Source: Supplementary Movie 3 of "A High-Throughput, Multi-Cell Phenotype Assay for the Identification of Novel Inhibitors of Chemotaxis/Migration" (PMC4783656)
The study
The authors set up a high-throughput Dictyostelium aggregation assay to screen small molecules for effects on chemotaxis, then test two candidate compounds directly on Dictyostelium and human cells.

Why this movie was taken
It is a direct chemotaxis test on fresh human blood neutrophils. Cells were treated for 4 h with PD 169316 (normally used against p38 MAPK), SB 525334 (normally used against TGFβ receptors) or DMSO (control), then put in EZ-TAXIScan channels with a 0–0.1 µM gradient of the chemoattractant fMLP at 37 °C. Greyscale images, apparently transmitted light; no fluorescent marker is described. Six channels are stacked, labelled from top to bottom: control, PD 169316 1, 5 and 10 µM, SB 525334 5 and 10 µM. Cells start along the upper edge of each channel; the gradient direction is not marked. Images were taken every 15 s for 30 min (120 frames). No scale bar or printed clock.

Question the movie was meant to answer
How do neutrophils move in an fMLP gradient, in speed and direction, with each compound and dose compared with control?

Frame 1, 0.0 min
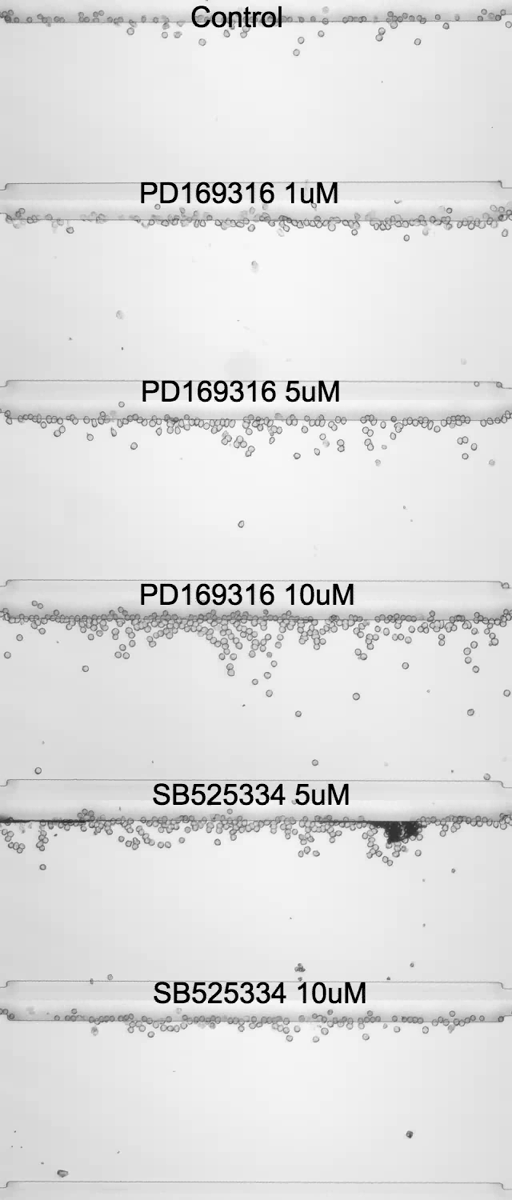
Human blood neutrophils are poised at the entrance to a chemotaxis channel, mostly unpolarised and not yet committed to a direction. From other work, neutrophils detect fMLP, a mimic of bacterial formyl peptides, through the Gi-coupled receptor FPR1. Stronger receptor signalling on one side recruits PI3K and Rac, which drive Arp2/3-based actin growth into a leading pseudopod, while RhoA and myosin II contract the rear. Their fast, weakly adhesive crawling brings them to infection sites within minutes.

The experiment asks whether 4 h of PD 169316 or SB 525334 alters speed, steering or both. p38 has been reported to limit FPR1 desensitisation, so its loss could weaken sustained guidance; a TGFβ-receptor role on this timescale is less obvious, and off-target action is possible for either drug.

In all six channels the cells line the starting edge, and in the SB 525334 close-up they are nearly all round, without clear fronts or tails. The open channel beyond is almost empty, so the gradient presumably rises across it, though one frame cannot show this. Loading is uneven: PD 169316 10 µM holds the most cells, some already well into the channel, whereas control has few. Later comparisons should therefore follow individual displacement rather than the number of cells that advance.

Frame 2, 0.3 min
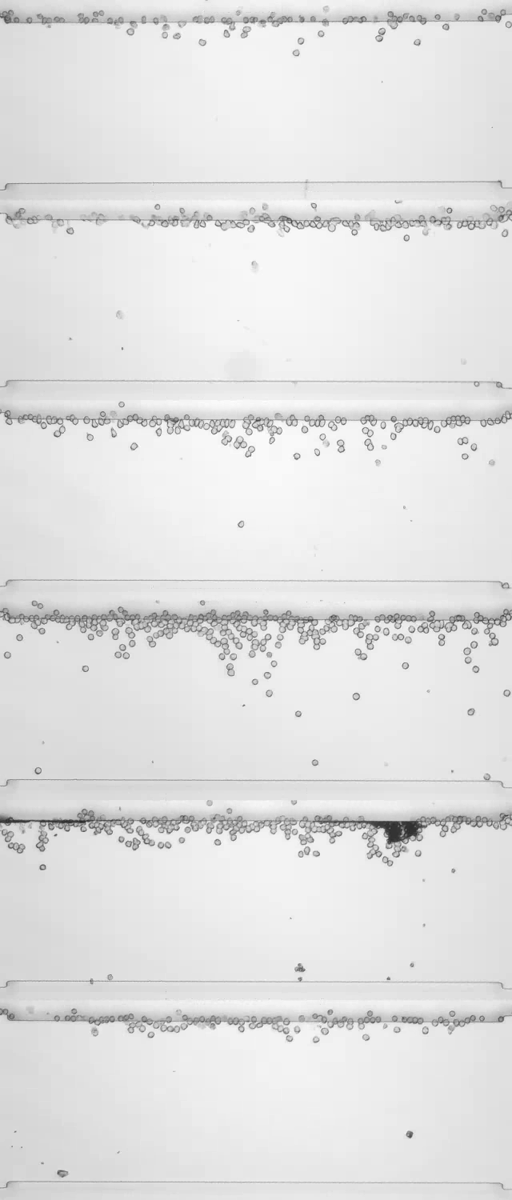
The neutrophils have not yet begun to migrate. Over these 15 s, cells in all six channels, control included, hold their places along the starting edge, and the SB 525334 cells seen close up stay rounded, with no clear leading pseudopod or tail. At the 10–20 µm/min typical of neutrophils in other work, a crawling cell would cover less than about half its own diameter in this time, so the stillness says nothing yet about either drug. The fMLP is probably still diffusing across the channel, or the cells have sensed it but not yet organised a stable front.

The cells already deep in the PD 169316 10 µM channel also stay put, which suggests that loading, rather than an early burst of migration, placed them there. No group of cells drifts together, so bulk flow appears negligible and later displacement can more safely be read as active crawling.

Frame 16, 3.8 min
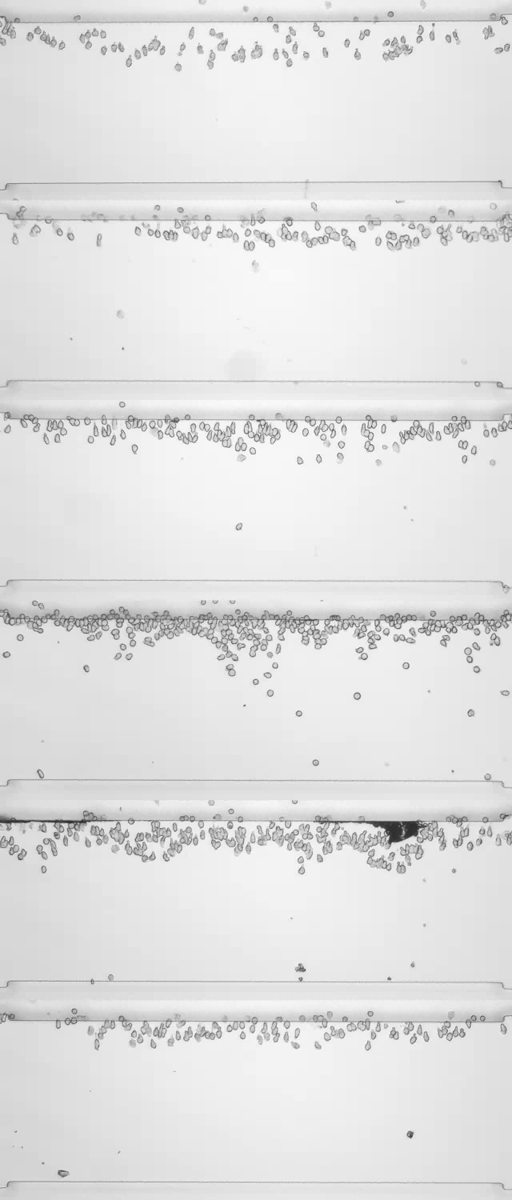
The neutrophils have now polarised and most groups have begun crawling, control fastest. After a lag of about a minute, control cells elongate along the channel and leave the edge together, advancing about three cell diameters, some four or more. This shared heading fits a gradient rising across the channel, with FPR1 signalling probably confining Rac-driven actin growth to the up-gradient side and myosin to the rear.

PD 169316 at 1 µM and both SB 525334 doses also turn from round to elongated and set off on the same heading, but typically gain only about one to two diameters, so their motility is already weaker than control. At 5 µM PD 169316, many edge cells elongate and advance, but those already further in barely move.

At 10 µM PD 169316 the cells respond late and without travel: they are still round at 2.3 min, then many in the crowd elongate by 3.8 min while holding their places. They can therefore change shape, probably in response to fMLP, but do not yet turn it into crawling. Many isolated cells stay round and fixed, so crowding alone cannot explain the stall; p38, an off-target effect or toxicity could.

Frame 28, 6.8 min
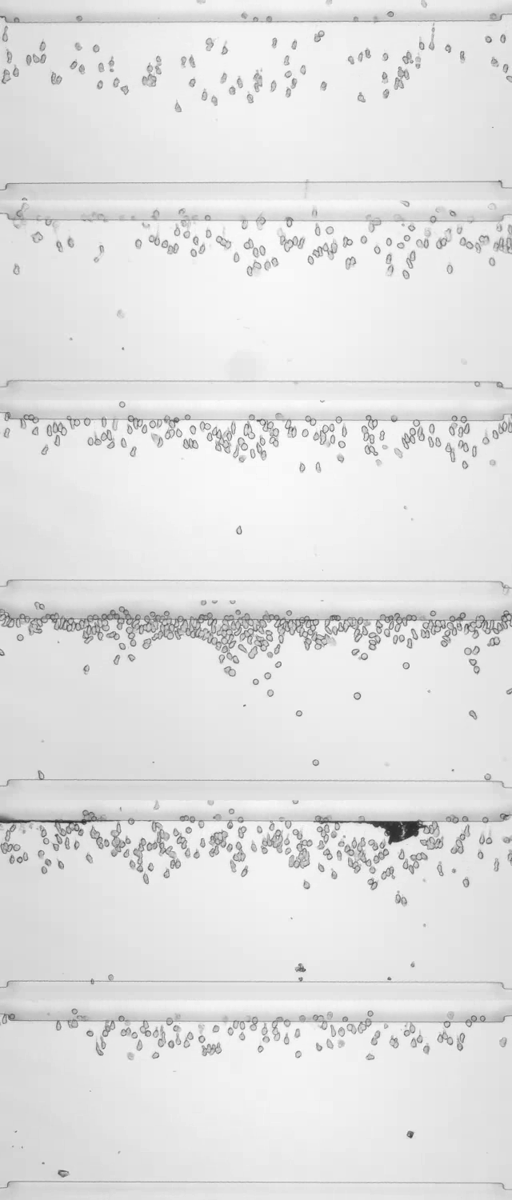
Control neutrophils are now in sustained, directed crawling. The group has almost cleared the starting edge and moved about three cell diameters deeper in 3 min, the fastest five to six, with no sign of turning back. PD 169316 at 1 µM and SB 525334 at 5 µM also advance, but a typical cell gains only about one diameter and many linger near the edge; only their leaders, at four to five, keep near control pace.

SB 525334 now separates by dose: at 10 µM a typical cell gains less than half a diameter and the leaders at most two. Many of these slow cells still look teardrop-shaped, broad end forward and narrow tail behind. They can apparently sense and polarise along the gradient, so the drug more likely limits travel: actin-driven protrusion, rear release or adhesion turnover. The target is unclear.

PD 169316 at 5 µM gives similarly slow progress despite elongated cells. At 10 µM much of the crowd is now elongated yet stays near the edge, while several isolated cells remain round and fixed. Both drugs therefore impair migration more at higher dose, and motility appears to fail while the ability to polarise remains.

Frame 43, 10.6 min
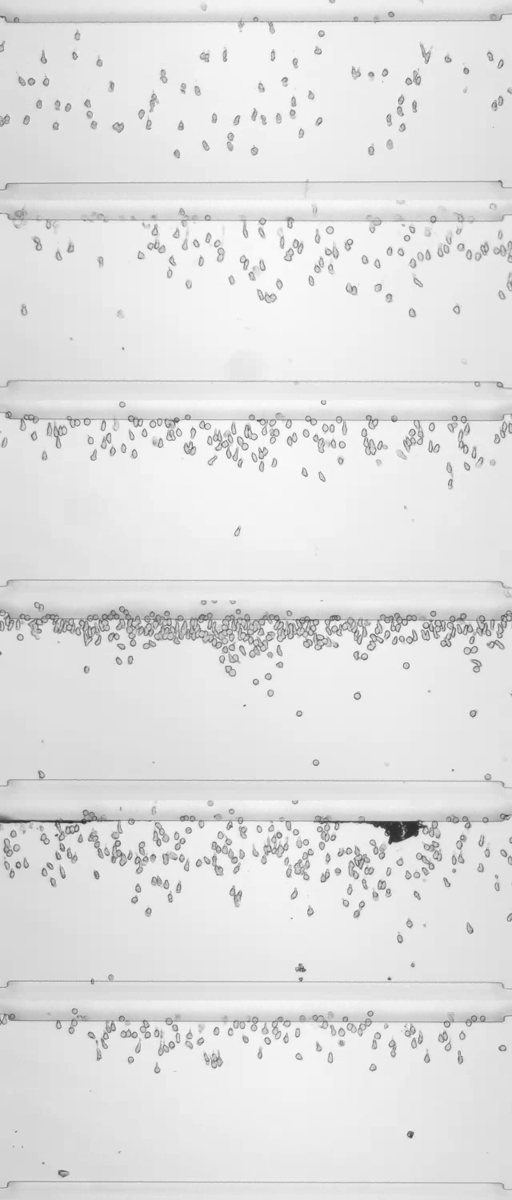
Control neutrophils keep crawling down the channel: the group gains about four cell diameters and the leaders six to seven without reversing, so FPR1 guidance persists beyond 10 min. The group also spreads out, with some cells lagging, so individual speeds differ even without drug.

A few cells in PD 169316 at 1 µM and SB 525334 at 5 µM gain nearly as much as control leaders, but the typical cell gains only about one diameter, roughly a quarter of control, and about a third barely move. Low doses therefore seem to reduce the number of cells moving well more than the top speed. Two neighbouring SB 525334 leaders separate lengthwise on the same heading, so their speeds differ while steering holds.

At SB 525334 10 µM the early crawl is dying away: most cells have stopped and only a few leaders gain one to two diameters. The drug lets the response start but not continue. Several of these cells trail long, narrow tails, possibly from poor rear release, but some control cells have tails too. PD 169316 at 5 µM cells keep creeping, mostly under half a diameter, a few one to three. At 10 µM, crowded cells elongate with little advance, and several isolated round cells remain fixed.

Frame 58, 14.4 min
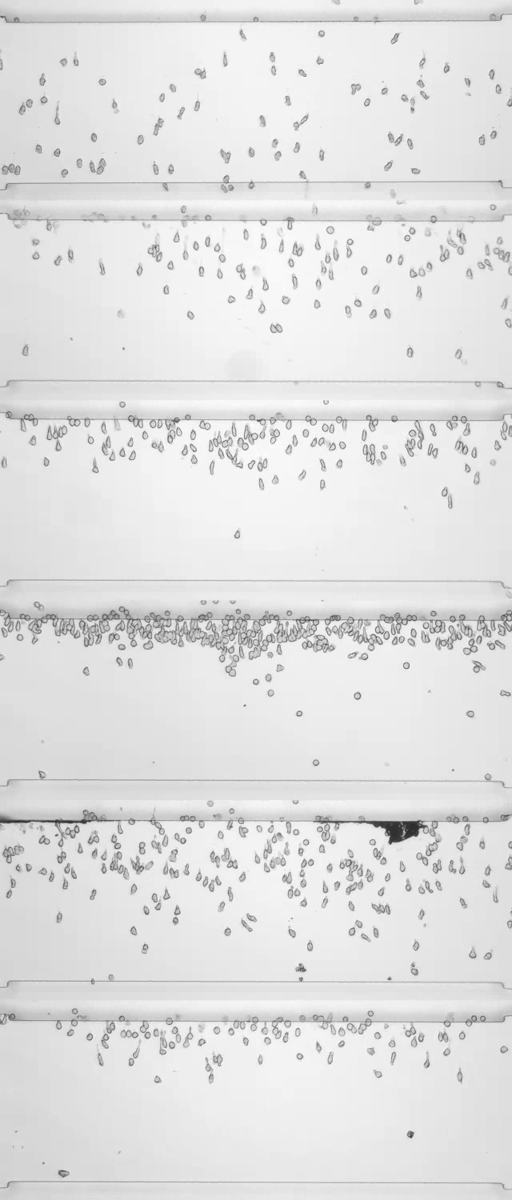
Control neutrophils have now crossed the channel: the first reach its far boundary at about 13 min, and by 14.4 min a few pass over it. A typical cell advances about four diameters and the leaders five to seven without turning back, which supports a source on that side. FPR1 signalling and adaptation probably keep a usable front-to-rear difference even as average fMLP rises.

The leading SB 525334 5 µM cells gain about three to five diameters at a nearly constant heading, and the front PD 169316 1 µM cells five to six, so their best cells crawl almost at control speed. The typical cell at either dose still gains only about one.

At SB 525334 10 µM, one cell in a tight cluster pulls ahead by one to two diameters, another leader gains only one, and most others are now stationary. PD 169316 5 µM cells mostly gain less than half a diameter, although a handful gain two to three; one isolated elongated cell deep in the channel creeps less than half, so a polarised shape alone does not ensure traction. At 10 µM the crowd near the edge is largely elongated but still advances only a fraction of a diameter, while several isolated round cells hold position.

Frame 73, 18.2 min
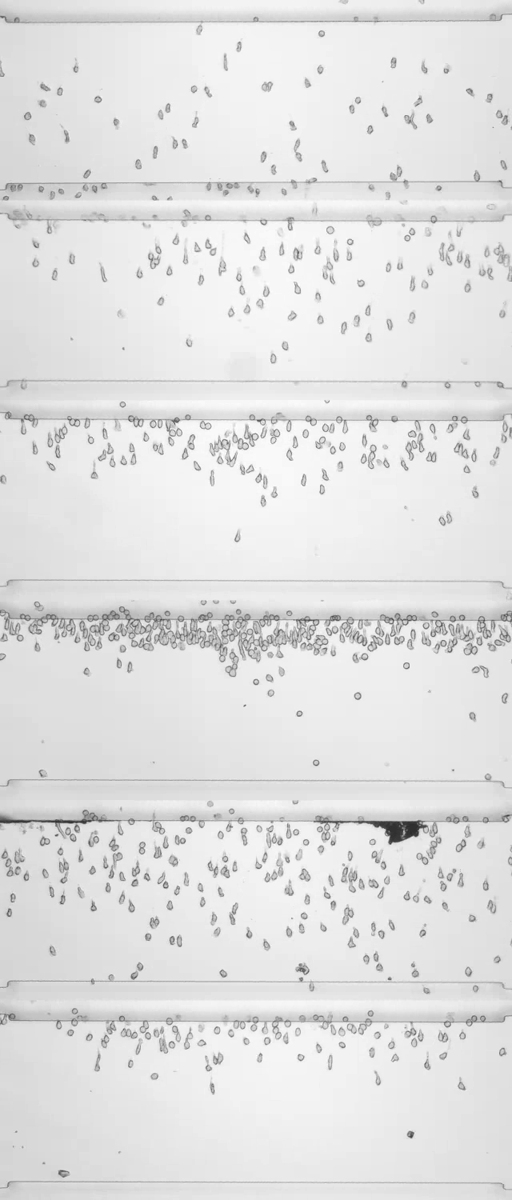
Control neutrophils are now collecting at the end of their run: about twenty lie just beyond the far boundary, most moving slowly or holding there instead of crawling on. The gradient probably flattens there, near the source, leaving FPR1 little front-to-rear difference to read, though the change in channel depth could also hold them. The view ends only two to three cell diameters further on and a few cells pass out of it, so the halt is not complete.

The low-dose leaders catch up. SB 525334 5 µM leaders cross from about 15.8 min, and three PD 169316 1 µM cells cross at about 17 to 18 min. Behind them SB 525334 5 µM cells range from four or more diameters gained to almost none, and about a third barely move, so this dose leaves very unequal motility in the same gradient.

At SB 525334 10 µM nine cells in ten are stationary; leaders gain one to one and a half diameters, and one elongates, rounds again and slips slightly backward, so polarity there can be unstable. The leading PD 169316 5 µM cells gain two to four diameters, but an isolated one creeps less than half. At 10 µM the crowd barely advances, though single cells at its front now gain one diameter or slightly more.

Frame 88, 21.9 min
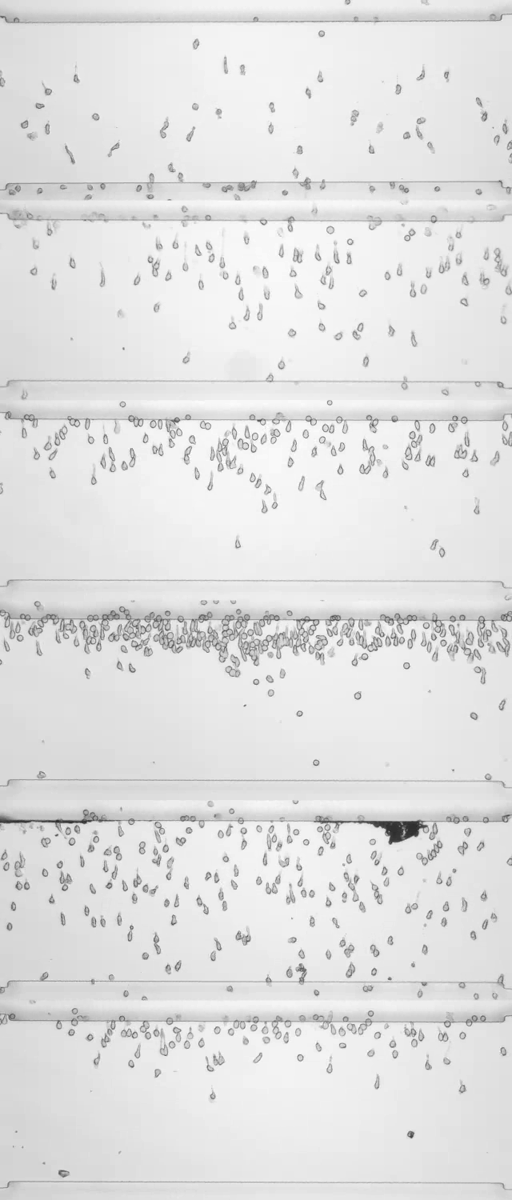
Control neutrophils keep leaving the channel, and many of those past the far boundary stay just beyond it. Laggards still advance by unequal amounts, but a round cell near the start stays fixed, so occasional non-responders need no drug.

SB 525334 at 5 µM now repeats this arrival: several more leaders cross, then most slow sharply within one or two diameters. One stretches sideways beyond the boundary and barely advances. Since treated and control cells slow at the same place, a local cue, probably the flattening gradient or the change in channel depth, seems more likely than a drug effect.

At SB 525334 10 µM, the leader gains about one diameter despite its persistent teardrop shape, while a neighbour changes shape in place. Protrusion without travel suggests poor traction or rear release. PD 169316 1 µM leaders gain two to three diameters. At 5 µM, a neighbouring pair gains about three, and the isolated elongated cell creeps about one in the same direction. At 10 µM the crowd has begun to loosen: its front moves out by about half a diameter, and more cells show tails pointing back to the starting edge. This is slow, polarised creeping rather than recovery, and isolated round cells still hold their places.

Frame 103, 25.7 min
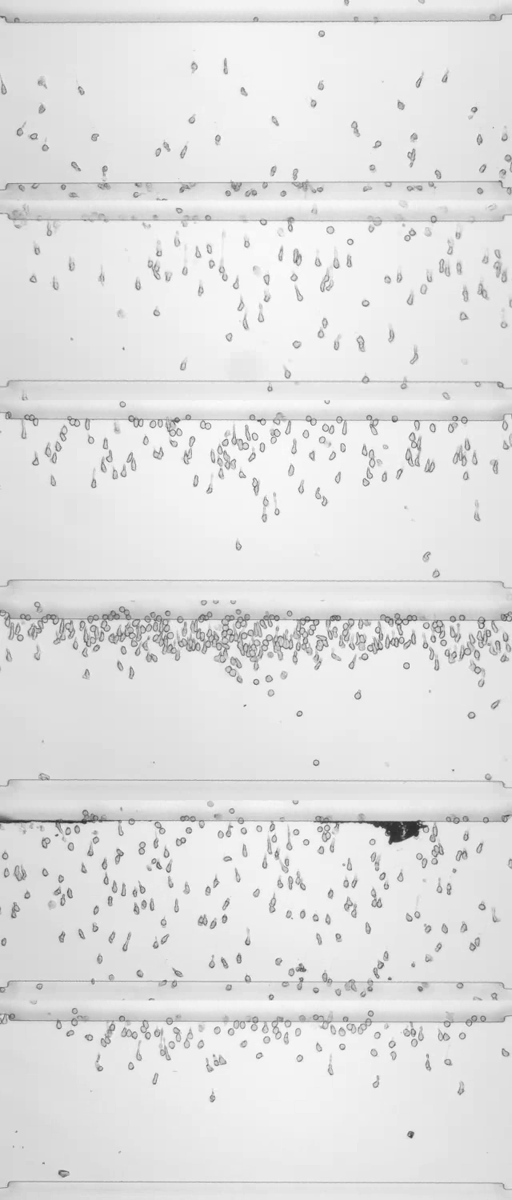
Neutrophils treated with SB 525334 at 5 µM are still responding late in the gradient. Several more cross the far boundary and join those lingering just beyond it, while cells behind them crawl on with the same heading. A touching pair of round cells near the start stays fixed throughout, so moving and non-moving cells persist side by side.

At SB 525334 10 µM, crawling has nearly stopped: almost every cell moves less than half a diameter. The leader keeps its forward teardrop shape and thin tail but gains almost nothing in almost 4 min, and a neighbour elongates while advancing only about one diameter. The stall that began before 10 min is now almost complete, although polarity remains in many cells. Protrusion may be failing to generate traction, or rear release may be failing; shape alone cannot separate these.

Control laggards still advance, some by three diameters or more. One PD 169316 1 µM leader crosses, but others gain only one to two. At 5 µM the leading pair gains two to three while the isolated cell barely creeps. At 10 µM the crowd stays near the edge, with tailed cells at its front edging forward by about one diameter at most.

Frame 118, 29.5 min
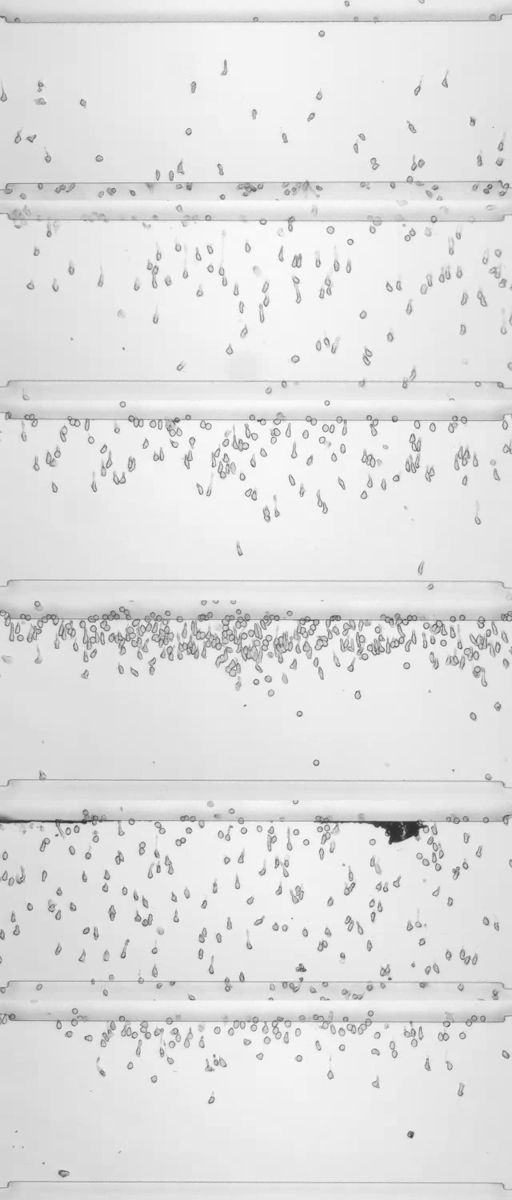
Control neutrophils finish with roughly half or more of the group across the channel, while the remaining laggards typically gain about two diameters and the fastest about four. One elongated, tailed control cell stays put throughout, so polarised stalling also occurs without drug; the higher doses seem to make it more common.

SB 525334 at 5 µM shows both outcomes: one cell crawls about three diameters toward the exit while a long-tailed neighbour stays anchored, probably by poor rear release. At 10 µM, the leader holds position while changing shape, and a nearby elongated cell rounds up without advancing, so its polarity is not stable.

PD 169316 at 5 µM finally has one of its leading pair just past the far boundary. At 10 µM the crowd ends looser, its front about two diameters further out than at the start, with many cells elongated and trailing tails toward the starting edge; several isolated round cells have not moved. Moving cells in every channel keep the down-channel heading, so both drugs, increasingly with dose, appear to impair motility more than steering. The movie cannot say whether p38, TGFβ receptors, another target or toxicity is responsible.

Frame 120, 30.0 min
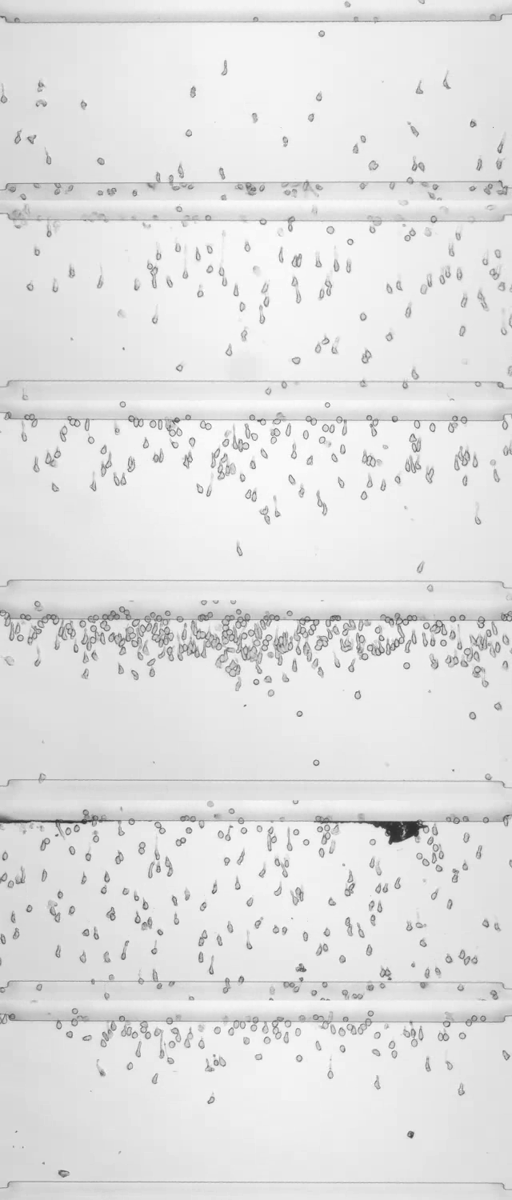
The neutrophils end the recording in the same dose-dependent states, with no new response in these last 30 s. That is expected: even at the earlier pace of a typical control cell, roughly one diameter per minute, a cell would advance only about half a diameter. A few control and SB 525334 5 µM cells near the exit make steps of about that size, still heading down the channel, while long-tailed SB 525334 neighbours stay anchored.

At SB 525334 10 µM, the leader holds its place, and a rounded cell behind it lengthens without advancing. Its cortex is therefore still active, and probably what fails is the conversion of shape change into traction or rear release. In PD 169316 10 µM, many crowd cells keep their tails directed back to the starting edge but gain almost nothing.

The conclusion that steering is spared needs a limit: it applies to cells that move or hold a directed shape. It is untested in the isolated round PD 169316 10 µM cells, and only weakly tested in the crowd, which starts against the edge and has little choice but to spread down the channel.

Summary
Neutrophils sense fMLP through FPR1. From other work, stronger signalling on one side drives Rac- and Arp2/3-dependent protrusion there, while myosin contracts the rear. At 0 min the cells line the starting edge, mostly rounded. By 3.8 min most groups have polarised and begun crawling across the channel, control already two to three times as far as the others. By 6.8 min control cells have nearly cleared the edge, and their leaders reach the far boundary at about 13 min. Arrivals then slow and collect just beyond it, probably where the gradient flattens or the channel deepens, though the view ends close behind and a few leave it.

PD 169316 at 1 µM and SB 525334 at 5 µM leave some fast cells but many laggards; SB leaders cross from about 15.8 min and PD leaders from about 17 min. PD 169316 at 5 µM slows most cells to a creep, and only one or two reach the boundary by 30 min. SB 525334 at 10 µM lets cells set off but stalls most of them by about 10 min, the best reaching nearly mid-channel. PD 169316 at 10 µM delays shape change to about 3 min and holds the crowd near the start; it then loosens slowly, its front gaining about two diameters as many cells grow tails.

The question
The movie answers this partly: clearly for net progress, less so for steering. Between 6.8 and 10.6 min a typical control cell gains about four diameters, the low doses about one, and PD 169316 5 µM and the two 10 µM doses much less than half. If this is the standard 260 µm channel (PMC5374612), typical control cells move at about 12 µm/min and leaders at about 20. Both compounds reduce progress with dose. From 14.4 to 29.5 min the two 10 µM conditions are most impaired, and a typical cell in either barely moves; PD 169316 5 µM follows, and the low doses are milder. Nearly all cells that move, in every channel, head down it, so motility seems more affected than direction. Steering is untested in the isolated arrested cells. Uneven loading and one channel per dose limit comparison. No target is identified.

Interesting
First, the two 10 µM doses fail with different timing. SB 525334 cells crawl, then stop with teardrop shapes and tails kept; PD 169316 cells respond late and creep. Polarity may be uncoupled from traction or rear release: in the same kind of channel, infected neutrophils with poor rear retraction also orient but become elongated and slow (PMC9630475). The time courses are fairly secure, the mechanism is not, and some control cells stall too. Traction microscopy with integrin and myosin reporters, plus washout, would test it.

Second, several isolated round cells deep in the PD 169316 10 µM channel hold position for 30 min, while crowded cells elongate. In the 5 µM channel, an isolated elongated cell creeps about four diameters overall, so isolation alone does not prevent travel. The fixed cells may lack neighbour-derived signals such as LTB4, sit in saturating fMLP, or be damaged. This is low confidence; viability dyes, controlled seeding and BLT1 blockade would separate these.

Third, low doses leave fast and stalled cells side by side. Individual drug sensitivity or pre-existing neutrophil states could explain this. The variation is clear, but controls vary too; single-cell tracking with FPR1 and phospho-p38 measurements across donors would test it.

